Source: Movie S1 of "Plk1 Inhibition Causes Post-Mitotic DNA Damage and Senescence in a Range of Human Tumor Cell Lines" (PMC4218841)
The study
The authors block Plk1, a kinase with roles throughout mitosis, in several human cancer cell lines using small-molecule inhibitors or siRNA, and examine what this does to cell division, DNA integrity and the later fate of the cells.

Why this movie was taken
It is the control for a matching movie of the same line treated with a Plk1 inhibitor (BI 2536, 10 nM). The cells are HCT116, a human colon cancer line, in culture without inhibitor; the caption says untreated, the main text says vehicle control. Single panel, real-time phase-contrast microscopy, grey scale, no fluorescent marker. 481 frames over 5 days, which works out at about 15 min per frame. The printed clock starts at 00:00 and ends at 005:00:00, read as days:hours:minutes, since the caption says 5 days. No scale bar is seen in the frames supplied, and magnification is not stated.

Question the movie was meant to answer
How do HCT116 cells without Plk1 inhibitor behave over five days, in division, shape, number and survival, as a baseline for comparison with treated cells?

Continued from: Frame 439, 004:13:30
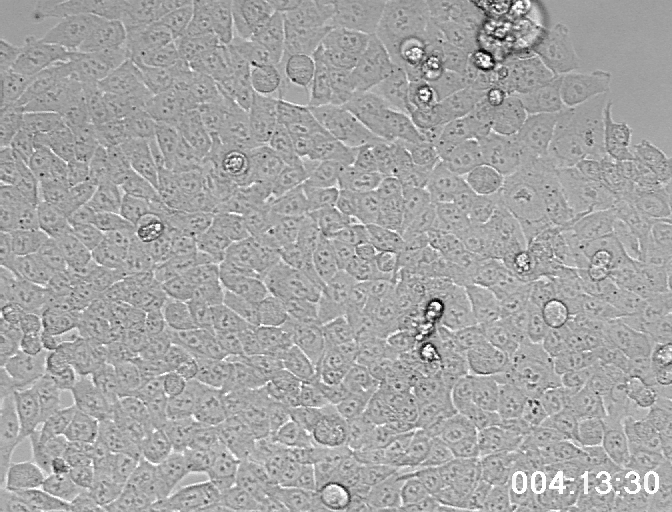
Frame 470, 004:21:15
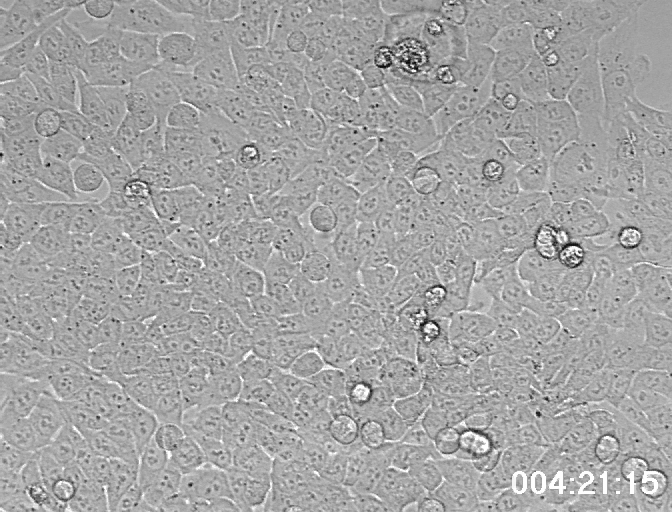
The sheet has passed through a short lull and entered an eighth round of mitosis, with perhaps 380–420 cells in view. Few cells are round at 14:45–16:00, but spheres and pairs are widespread by 17:30–18:45, about 15 hours after the seventh round began, so some synchrony survives. On the right, a sphere at 14:45 is a pair by 15:45.

Other cells stall. The bright lower-margin sphere stays round until about 15:45, then lengthens and appears to separate into two bodies by 16:15, nearly nine hours after it rounded, so even a very long mitosis can end in cleavage. A two-lobed cell further right becomes one sphere by 14:45 and keeps a round outline through 21:15 while its interior looks coarse, so it may be held in mitosis or dying. Nearby, a sphere beside an older corpse turns lumpy by 20:00 and granular by 21:15, when a neighbour has also darkened. These are probably apoptotic, though early blebbing can look similar.

The inner giant's remnant swells into a broad, clear bleb by 18:45 and shifts over the sheet, suggesting its tether has loosened; it still never cleaves. At the right margin, a large flat cell with a lobed nucleus or clustered nucleoli stays spread and undivided, consistent with arrest.

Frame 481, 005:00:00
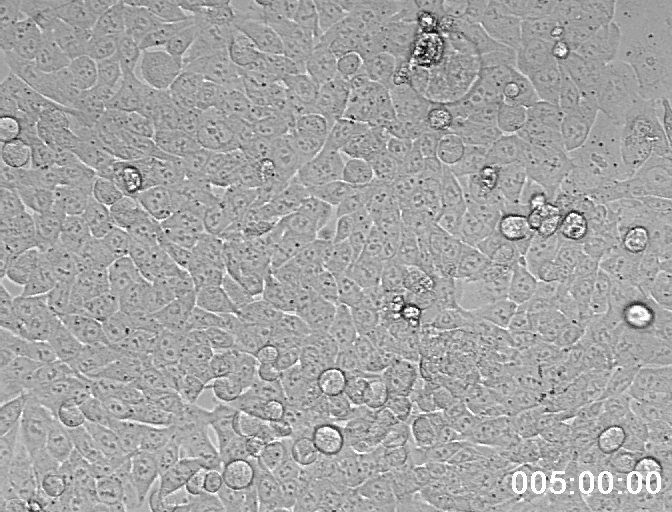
The eighth round of mitosis is still running as the movie ends, with roughly 400–450 cells in view. Beside the central corpses, neighbours flat at 21:15 include spheres by 21:45, form a cluster of small rounded cells by 22:30, and have mostly respread by midnight. Farther right, a sphere with a plate-like line at 22:15 is a pair at 22:30 and low-lying by midnight, consistent with prompt anaphase and cytokinesis.

Not every cell exits mitosis promptly: a sphere near the lower margin and another at lower right stay round throughout, probably delayed. A sphere beside the right-hand corpses turns small and bright by 23:00 without a clear division, so it may be dying. Its granular neighbours never respread, supporting apoptosis. The inner giant's remnant remains a broad bleb beside clumped contents, still uncleaved.

Overall, this baseline shows sustained, mostly quick division and respreading into a nearly continuous sheet, with a minority of arrested, delayed or dying cells even without Plk1 inhibitor.

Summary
HCT116 cells grip the substrate and each other, loosen and round up to divide, then respread, so the island enlarges through repeated mitosis. Eight flat interphase cells at 00:00 became 15 by 15:15, about 25 by 001:06:15, 45 by 001:21:15, 75–80 by 002:12:15 and 100 by 002:21:30. Seven of the eight founders divided in the first wave. Divisions came in waves about 14–16 hours apart, probably because the founders were close relatives; the waves later broadened but never vanished. In the first wave each cell cleaved within about 30–45 minutes of rounding, while respreading took from one hour to several. Rounding opened gaps and respreading closed them, so by 003:20:45 the island, joined with a neighbour, formed a nearly continuous sheet of smaller cells.

A minority behaved differently. Two early cells became flat giants that never divided; one collapsed between 004:00:15 and 004:01:45 and probably died. Scattered cells condensed or fragmented from 002:14:45 onward, some from the rounded state and some straight from flat interphase. Division continued to 005:00:00, with roughly 400–450 cells in view.

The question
The movie answers this clearly in kind, but only partly in numbers. Without inhibitor, HCT116 cells proliferate throughout, usually alternating flat, polygonal interphase with brief rounding, and most survive (00:00, 002:12:15, 003:11:45, 005:00:00). Prompt division is clearest at 06:15–09:15, 003:00:15–01:15 and 004:06:30–07:45. Delay, death and giant cells also occur untreated (003:04:45, 003:14:30, 004:08:30), so treatment effects must exceed that background. Late counts are estimates: cells leave the field, a neighbouring island joins, and overlap hides borders, which also prevents firm rates of mitotic delay or death. One field of one line cannot show Plk1's role without the treated movie, and Plk1 activity was not measured.

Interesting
1. Giant cells kept spreading without division for days. One was a founder that never rounded; the other was born at 08:00 and stopped, although its sister divided at 21:00 (001:06:15). The latter's nucleus became very large. They may be polyploid and arrested, perhaps through p53–p21: in unperturbed non-transformed cells, DNA damage from the mother's S phase can raise p21 and arrest daughters [PMC5364389]. Enlargement is certain, arrest likely, cause a guess. Track FUCCI and histone reporters, stain p21, measure DNA content and compare p53-null HCT116.

2. The clone stayed partly synchronous, with a wave still discernible at 004:17:30. Relatives may inherit similar cycle timing, as in other human cancer cells [PMC7018508], or neighbours may influence each other. I am confident of early synchrony, less of later waves because new cells enter. Lineage tracking could compare sisters with equally close unrelated neighbours.

3. Some cells stayed round for hours, with different ends: late cleavage (003:04:45; apparently 004:16:00 after nearly nine hours), possible slippage (004:13:30), or death, as beside the central corpses at 004:06:45–08:15. Spontaneous segregation errors, stress or local crowding could contribute. Long rounding and death from the rounded state are fairly sure, mitotic arrest less so. Histone, tubulin and caspase reporters, with low-light controls and spatial statistics, would separate these.

